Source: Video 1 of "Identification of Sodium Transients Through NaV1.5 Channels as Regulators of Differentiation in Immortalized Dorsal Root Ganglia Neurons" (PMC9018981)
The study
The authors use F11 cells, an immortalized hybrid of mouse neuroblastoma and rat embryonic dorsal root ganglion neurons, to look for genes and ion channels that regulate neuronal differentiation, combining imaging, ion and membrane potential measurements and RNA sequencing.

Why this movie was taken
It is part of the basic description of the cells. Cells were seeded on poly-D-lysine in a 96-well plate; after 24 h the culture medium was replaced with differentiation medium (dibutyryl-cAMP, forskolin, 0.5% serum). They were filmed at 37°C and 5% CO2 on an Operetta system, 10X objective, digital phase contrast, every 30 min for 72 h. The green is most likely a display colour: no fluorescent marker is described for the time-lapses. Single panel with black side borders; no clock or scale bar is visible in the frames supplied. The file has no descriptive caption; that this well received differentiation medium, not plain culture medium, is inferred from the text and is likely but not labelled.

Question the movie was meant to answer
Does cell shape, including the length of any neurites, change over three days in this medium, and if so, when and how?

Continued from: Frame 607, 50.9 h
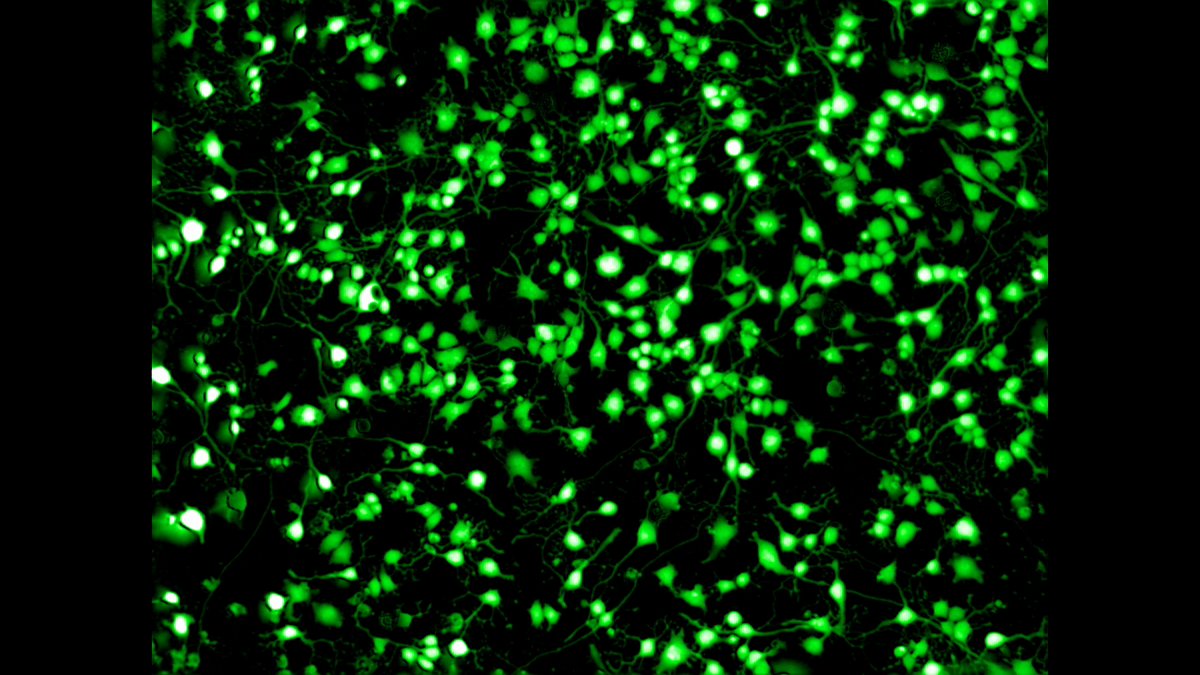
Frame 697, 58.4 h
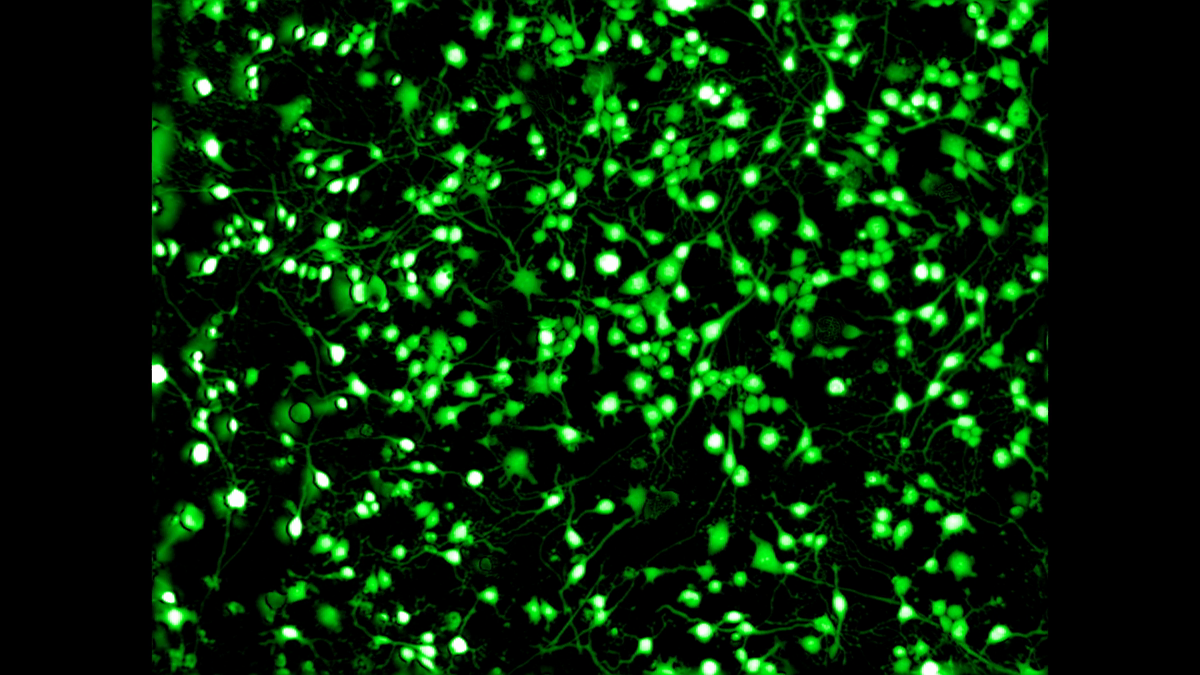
The F11 cells keep extending processes while some still divide, so outgrowth and cycling continue side by side into the third day. A bright, round cell above the central cluster gives way to two smaller neighbours by 54.4 h, and two others become pairs at 52.9 h, probably mitoses. The star-shaped cell has stopped advancing: it rebuilds its arms in place, turning compact at 55.9 h, then radiating again by 58.4 h. Its longest arm now appears to meet a process growing down from the multipolar cell above. Actin probably drives this searching, and contact may steady an arm, but no synapse is shown. The neighbouring bipolar cell still holds its axis, although its arms have become shorter.

The lower-left star that had turned faint is bright again by 55.9 h and carries a long process, so it did not die. Another profile below the gap alternates between lacy and bright, too fast for repeated collapse; phase reconstruction failing over thick or loosely attached cells fits better, further weakening lacy texture as evidence of death.

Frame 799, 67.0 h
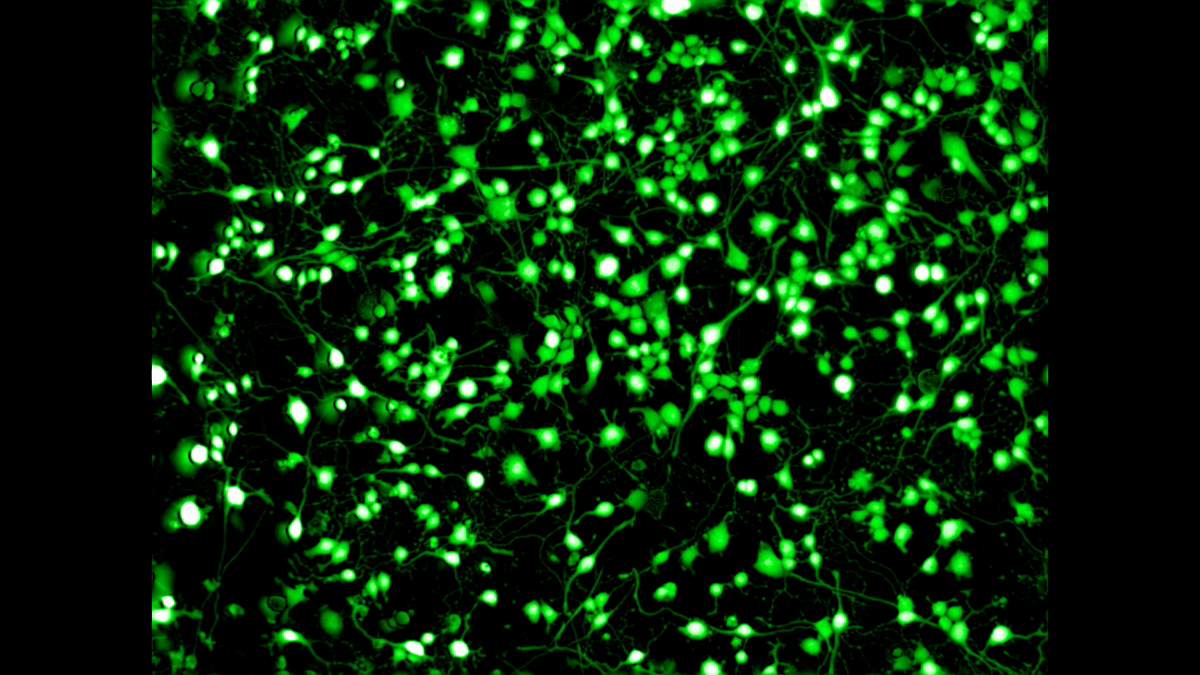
The F11 cells keep remodelling a denser neurite network, and even long-held processes prove impermanent. The bipolar cell that had kept both arms since 13.1 h pulls in its lower arm by 64.4 h and at 67.0 h is a compact body with an upper stub and fine threads, so its stability lasted about two days. Lost adhesion or renewed actomyosin contraction could explain this.

Beside the compact cluster bordering the central gap, a cell holds its long process almost unchanged until 64.1 h; its body then slides down it by 67.0 h, leaving a thinner trailing process. Extension first and body movement hours later resembles nucleokinesis, probably with dynein and myosin II moving the nucleus. Near the holed cell, a small body broadens into a polygon by 61.3 h, and a long, straight process running beside it becomes distinct by 62.7 h and thicker by 67.0 h. Tension with added microtubules or membrane could explain this, though bundling with another neurite is possible.

The star-shaped cell is polarising: most short arms shrink while one lengthens sideways to over two cell bodies by 67.0 h. Its link to the multipolar cell thins from a stout process to fine strands but is never lost.

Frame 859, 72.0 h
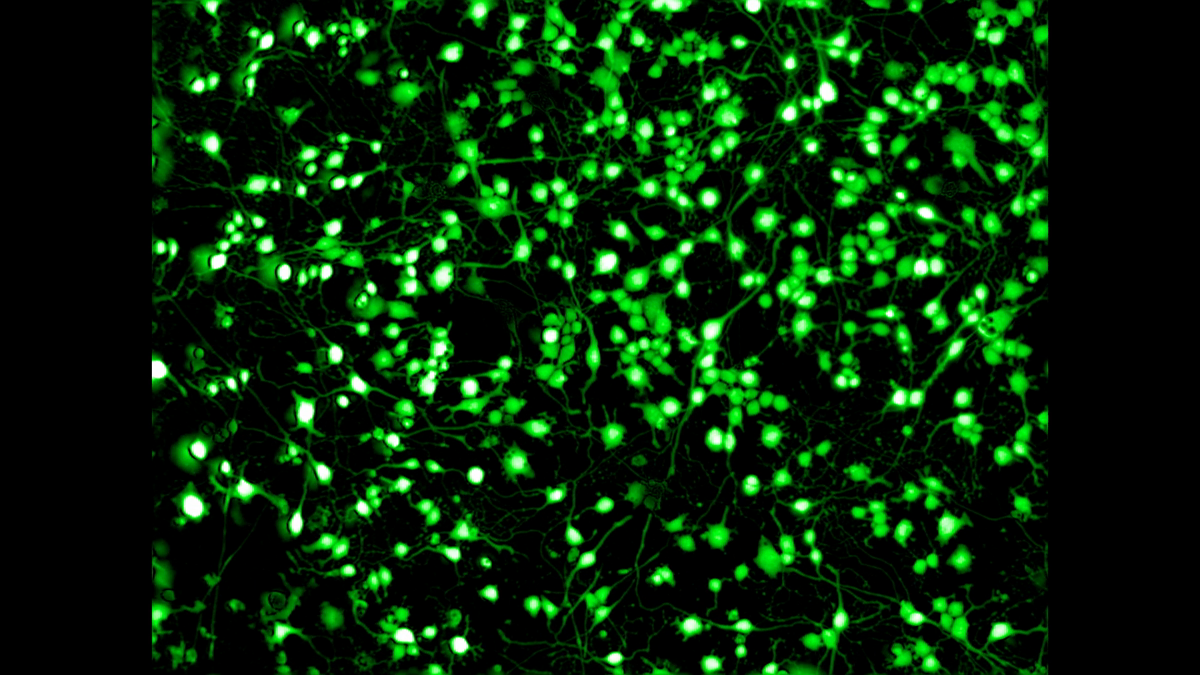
F11 cells are still both dividing and remodelling their neurites at three days, so the response to the medium remains uneven rather than a uniform terminal differentiation. One rounded cell right of the central clusters splits into three lobes at 68.0 h and shows two thinner cells by 69.0 h; another withdraws its processes, rounds at 68.5 h and is a pair at 69.0 h. Both are probably mitoses. A third round cell differs: round since at least 54 h, and flickering between bright and smooth-faint, it breaks into three lobes only at 72.0 h, which suggests mitotic arrest or death.

The star-shaped cell has become bipolar, with two stout processes, and its body moves up one of them by 72.0 h. Farther right, a lacy profile travels alongside a neurite and becomes a thick, holed, lobed cell by 71.5 h, strong evidence that it is alive; the neighbouring spindle follows it, forming a long, thick tract. Higher up, a body slides along its branched process, while a knobby neighbour condenses to a small bright body, possibly dying.

Across three days thin-process length has grown about threefold from its 9-14 h low, yet many bodies stay compact. Whether these neurites are electrically mature cannot be judged from shape.

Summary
F11 cells combine a dividing neuroblastoma parent with a sensory neuron parent, and over 72 h in this medium both inheritances show. At 0 h most cells are compact, though a few already carry processes. Within 0.5-4 h many spread, spike and polarise, fast enough for actin remodelling, probably helped by PKA restraining RhoA and by serum withdrawal. By 9-14 h much of this early growth has been withdrawn and many bodies are smoother and rounder, while a subset extends neurites several cell bodies long, probably as microtubules enter selected protrusions. From about 18 h thin-process length climbs steadily to the end. Individual cells stay changeable: some lose arms, some bodies slide along their own shafts, and even a bipolar cell that kept both arms from 13 to about 58 h has largely lost them by 67 h. Divisions run from the first two hours to the end, including in cells that carried processes, and many bodies stay compact. Outgrowth is therefore gradual, reversible and uneven, rather than a synchronous switch. Electrical maturity and synapses cannot be judged from shape.

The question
Yes, cell shape changes and neurites lengthen. There are two phases. Total thin-process length peaks near 3 h, mostly as short spikes, falls by about 40% by 9-14 h, then rises from about 18 h to roughly three times that low by 70 h. Counted cell bodies are nearly constant from 3 to 36 h and then rise by about a fifth, so the later gain is about 2.5-fold per cell body. These are relative values: the first frame is softer, fine neurites cross and fade, crowding hides cells, and no neurite was assigned to its own cell. Without a plain-medium control or certain labelling of this well, the change cannot be credited to the differentiation medium. The molecular causes are inferred.

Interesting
First, cell bodies slide along existing neurites, sometimes in both directions (13-30 h, 43.3 h, 67.0 h, 72.0 h). This could be nucleokinesis, retained from the neuronal parent; in migrating neurons actomyosin and dynein contribute its force [PMC7490296]. The movement is fairly certain; the mechanism is a guess. Label nuclei, centrosomes and microtubules, then inhibit dynein or myosin II.

Second, cells with processes still divide. About 40 clear divisions are visible among roughly 450-550 bodies, an undercount, but it suggests that only a minority cycles. Several dividing cells first lost a process and rounded up (21, 36.3, 45.8, 46.3, 68.5 h); one pair bore a process again within about 30 minutes. A few round cells gave three or four cells (18.6, 47.8 h), probably multipolar mitoses; polyploidy, including from cell fusion, causes these in other tumour lines [PMC6721694]. I am confident of the divisions and less sure of their cause. Combine FUCCI, a cAMP or PKA reporter and labelled centrosomes with lineage tracking.

Third, a round cell with holes, visible from about 1 h, sits against a flat motile cell, travels with it, parts from it near 25 h and spreads by 29.7 h; its many small holes become a few large ones. A similar holed cell appears at the right from 71.5 h. Fusing vacuoles, or debris engulfed from dying neighbours, could explain this. I am fairly sure the holes belong to the round cell, and unsure what they are. Test with lysosomal dyes, pH-sensitive labelled debris and confocal sections.

